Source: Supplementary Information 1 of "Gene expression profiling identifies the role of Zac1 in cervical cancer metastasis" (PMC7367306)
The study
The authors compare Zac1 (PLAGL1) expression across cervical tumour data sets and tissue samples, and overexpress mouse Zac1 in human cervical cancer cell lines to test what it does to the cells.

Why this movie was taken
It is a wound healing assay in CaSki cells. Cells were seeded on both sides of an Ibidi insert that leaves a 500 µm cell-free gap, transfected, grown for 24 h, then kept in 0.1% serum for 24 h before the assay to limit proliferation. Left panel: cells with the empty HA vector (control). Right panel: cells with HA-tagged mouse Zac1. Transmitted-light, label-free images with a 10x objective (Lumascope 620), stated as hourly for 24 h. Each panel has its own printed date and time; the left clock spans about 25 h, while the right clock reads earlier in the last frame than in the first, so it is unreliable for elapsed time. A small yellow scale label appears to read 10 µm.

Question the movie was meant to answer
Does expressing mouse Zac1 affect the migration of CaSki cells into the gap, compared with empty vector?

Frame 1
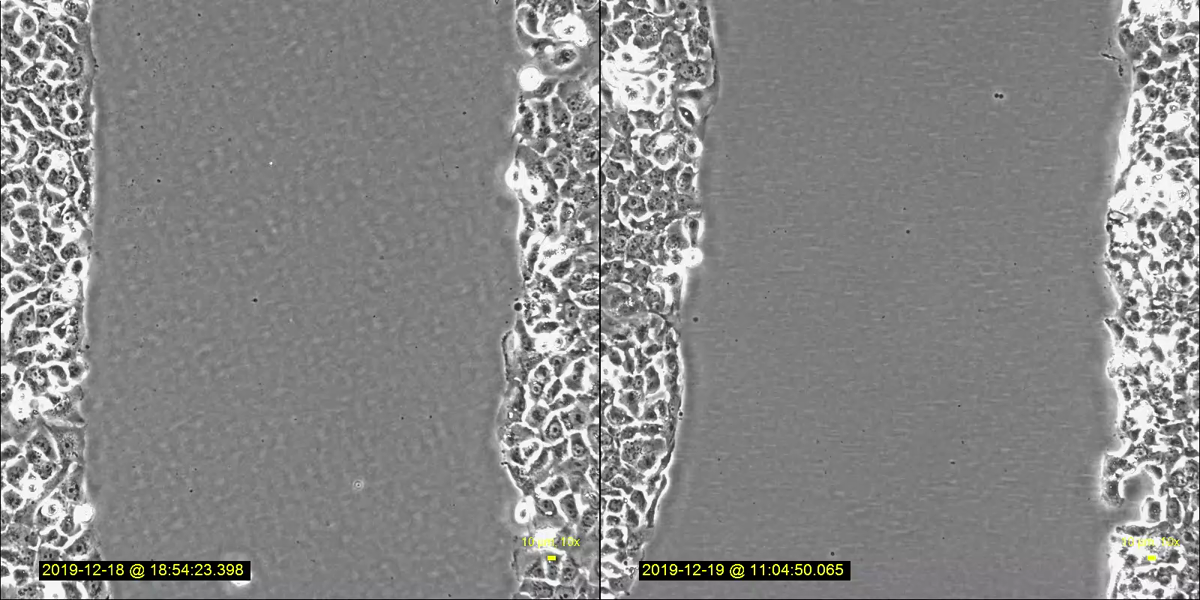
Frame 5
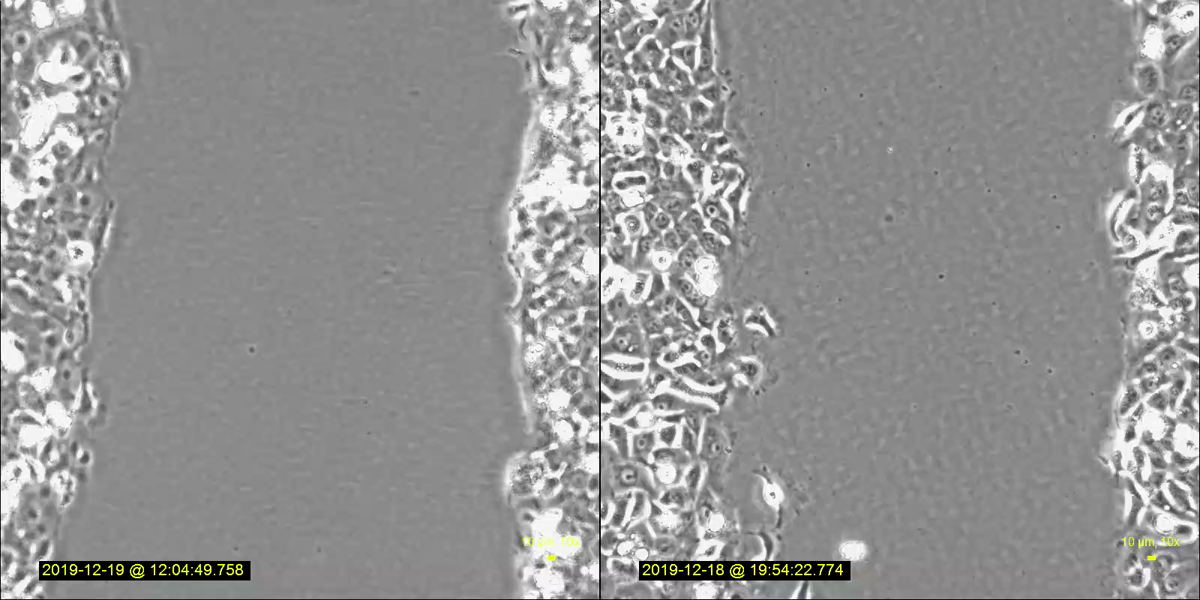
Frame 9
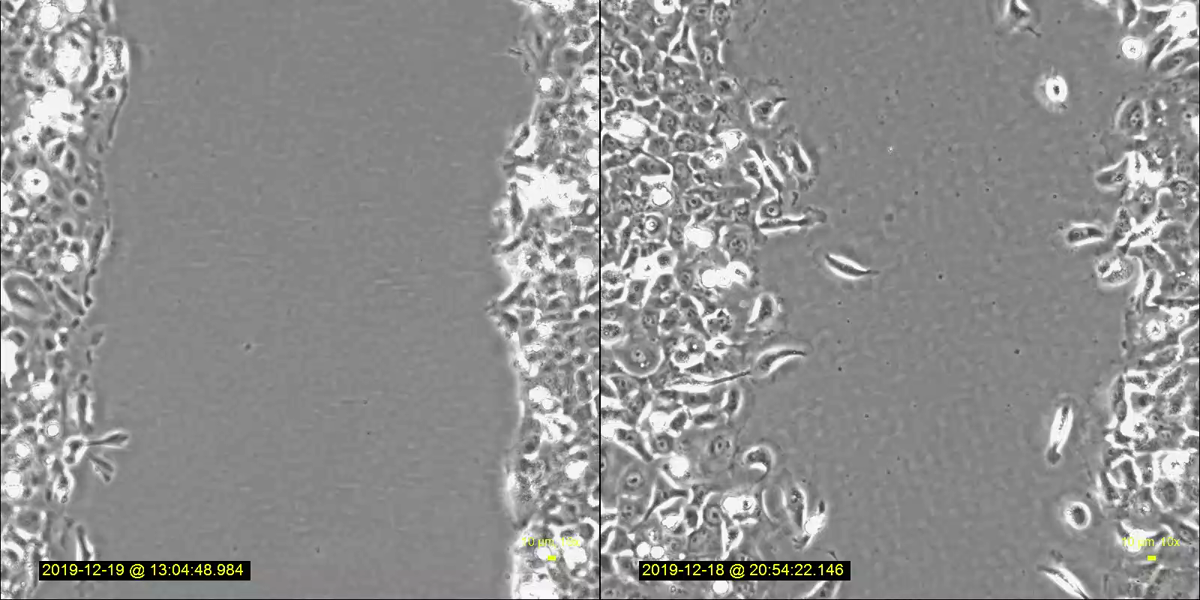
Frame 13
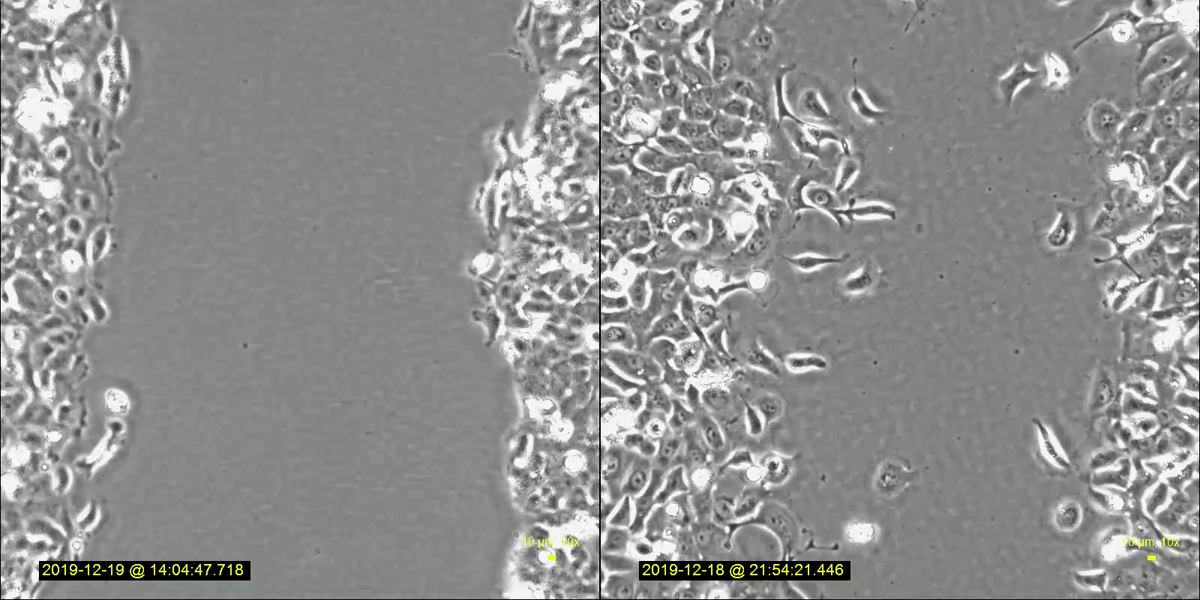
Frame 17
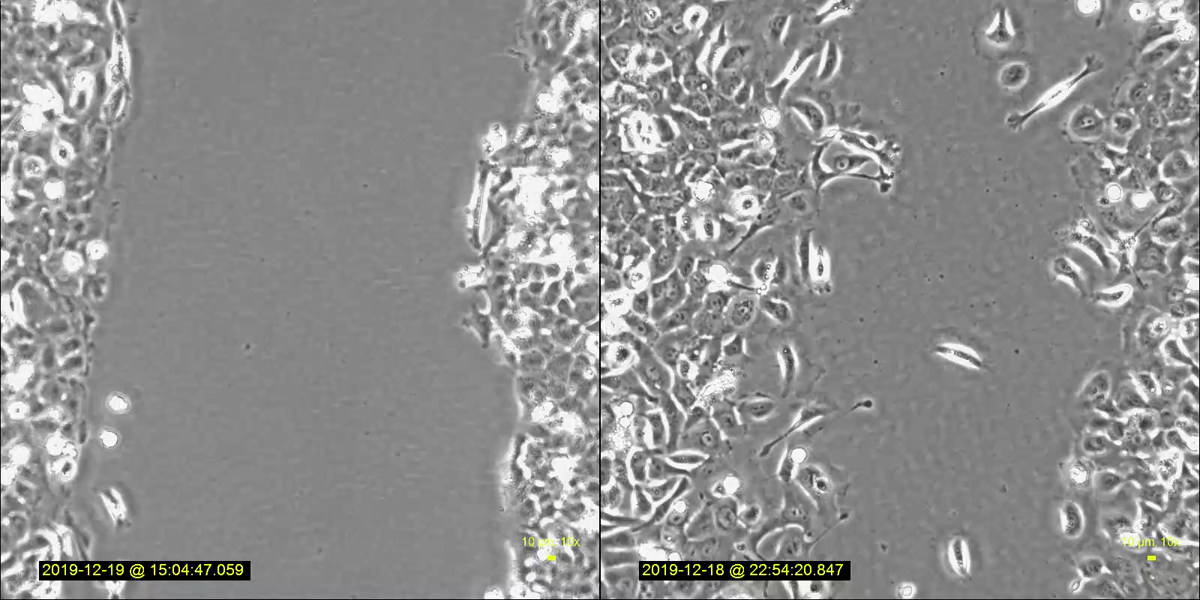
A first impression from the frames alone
The two cultures swap panels after the opening image, and each is followed for about 9 h, not 24 h. Seen: the printed clocks cross over. The opening left clock (18 Dec 18:54) continues on the right as 19:54, 20:54 and so on to 03:54. The opening right clock (19 Dec 11:04) continues on the left as 12:04 to 20:04. Sheet outlines and the fixed mark near the far margin swap with them. The apparent 25 h left clock is therefore two recordings joined together. Inference: assigning faster dispersal to Zac1 depends on which placement is correct. If the opening placement is right, the movie shows Zac1 cells moving more slowly. The recordings also start 16 h apart, which could mean a longer time in low serum for the slower culture.

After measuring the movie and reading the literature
Opening pictures of the CaSki movie are transposed
In one wound-healing movie the two opening images sit on the wrong sides, and the two cultures were filmed for 9 hours each about 16 hours apart; the paper's own figure pairs the images correctly, so this looks like an assembly error that does not reverse the published result.

What cannot be tested comes first: which construct each filmed well received, and when each culture entered low serum. No raw files, plate map or staining of those wells are available.

The first reader's observation holds. The CaSki movie has ten time points, each held for four frames. The opening left clock continues on the right and the opening right clock on the left; joined that way, each culture runs hourly for 8.998 h. The pixels agree independently. Texture of the bare substrate matches in 2 of 2 crossed pairs (r=0.43 and 0.56) and 0 of 2 same-panel pairs (0.04, 0.03), with constant offsets at all nine later time points. The SiHa movie, given the same test, matches only within panels, so the test works and the swap is in 1 of 2 movies. Fixed marks show it by eye. Correlating whole panels, cells included, did not decide the matter, because cells move.

The cultures start with equal bare area. Each measured from its own first image, one sends single cells across and keeps 19-45% of its gap at 9 h, depending on threshold; the other keeps 79-91%. This is one field per condition, and the slow culture's 1-3% rise at 1 h shows the size of small errors.

Fig. 7C nearly settles the labels. By eye, its eight CaSki tiles are movie frames 1, 13, 25 and 37, with the opening right image heading the slow HA series and the opening left image the fast mZac1 series. With the text's key, 9 of 10 movie time points and 4 of 4 figure rows make the fast culture mZac1. The simplest account, about 95%, is that only the opening stills were transposed. That Zac1 cells are the slow ones I put at 4%: figure and movie share authors, so it is not excluded.

The 9 h window is printed in Fig. 7C, though Methods say 24 h. The SiHa clocks span about 48 h.

One point remains. In 2 of 2 movies the two conditions were not filmed together: 16.17 h apart for CaSki, five days for SiHa. Longer low serum in the CaSki control is possible but untested, since preparation may have been staggered. The SiHa mZac1 panel also closes more than its control (0.78-0.88 against 1.00-1.04 of start), in line with the paper, but with the same weakness of separate filming. I found no mention of this timing in what I read.

Comparable mix-ups appear in published corrections. This is a presentation artefact of low biological interest.

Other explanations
1. Opening placement right and later frames swapped, so Zac1 cells are the slow ones: about 4%. For: the text's key applied to frame 1 alone. Against: Fig. 7C heads each series with its own 0 h image under the opposite label (4 of 4 rows consistent). Not excluded; needs plate map or staining.
2. Clocks mis-stamped, one culture per panel: below 1%. The gap texture matches only crosswise; the same test returns same-panel matches in the SiHa movie.
3. Camera-fixed pattern or compression: below 1%. Offsets are non-zero, differ between pairs and persist; flips and same-panel pairs give none.
4. A separate question, whether the 16 h offset (longer low serum or other handling) materially adds to the speed difference: perhaps 25%, a judgement, untested. For: the conditions were not filmed together in 2 of 2 movies. Against: preparation may have been staggered; in the SiHa movie the mZac1 panel also closes more (0.78-0.88 of start by the last time point against 1.00-1.04 for HA), but that pair was filmed 5 days apart, so it shares the weakness. HeLa in Fig. 7C looks the same way by eye; its filming times are not shown.

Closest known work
Nearest: PMC7367306 (opened), the source; its Fig. 7C has the right pairing and the 9 h limit. Left as new: only that the movie file contradicts it in the first time point, and that the two conditions were filmed 16.17 h apart. PMC7756941 (opened): correction, migration and invasion images mixed up during figure assembly; same kind of error, different study, still figures. PMC10486203 (opened): correction, results of two cell lines swapped, authors say conclusions unaffected; same kind, different assay. PMC10514857 (passages opened): variables in scratch assays can give false positives and negatives; a general caution. PMC8579152 (search extract only, not opened): correction of a misplaced CaSki image. Two searches found no correction to the source.

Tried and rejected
Whole-panel correlation was too weak because cells move; limiting it to the cell-free gap worked. A first segmentation with hole filling wrongly closed the fast culture's gap at 8-9 h; replaced by a four-threshold version. Camera pattern and mis-stamped clocks tested and rejected. Floating particles could not be matched. Figure files are not readable in Python, so the Fig. 7C match is by eye on landmarks, not a computed correlation.

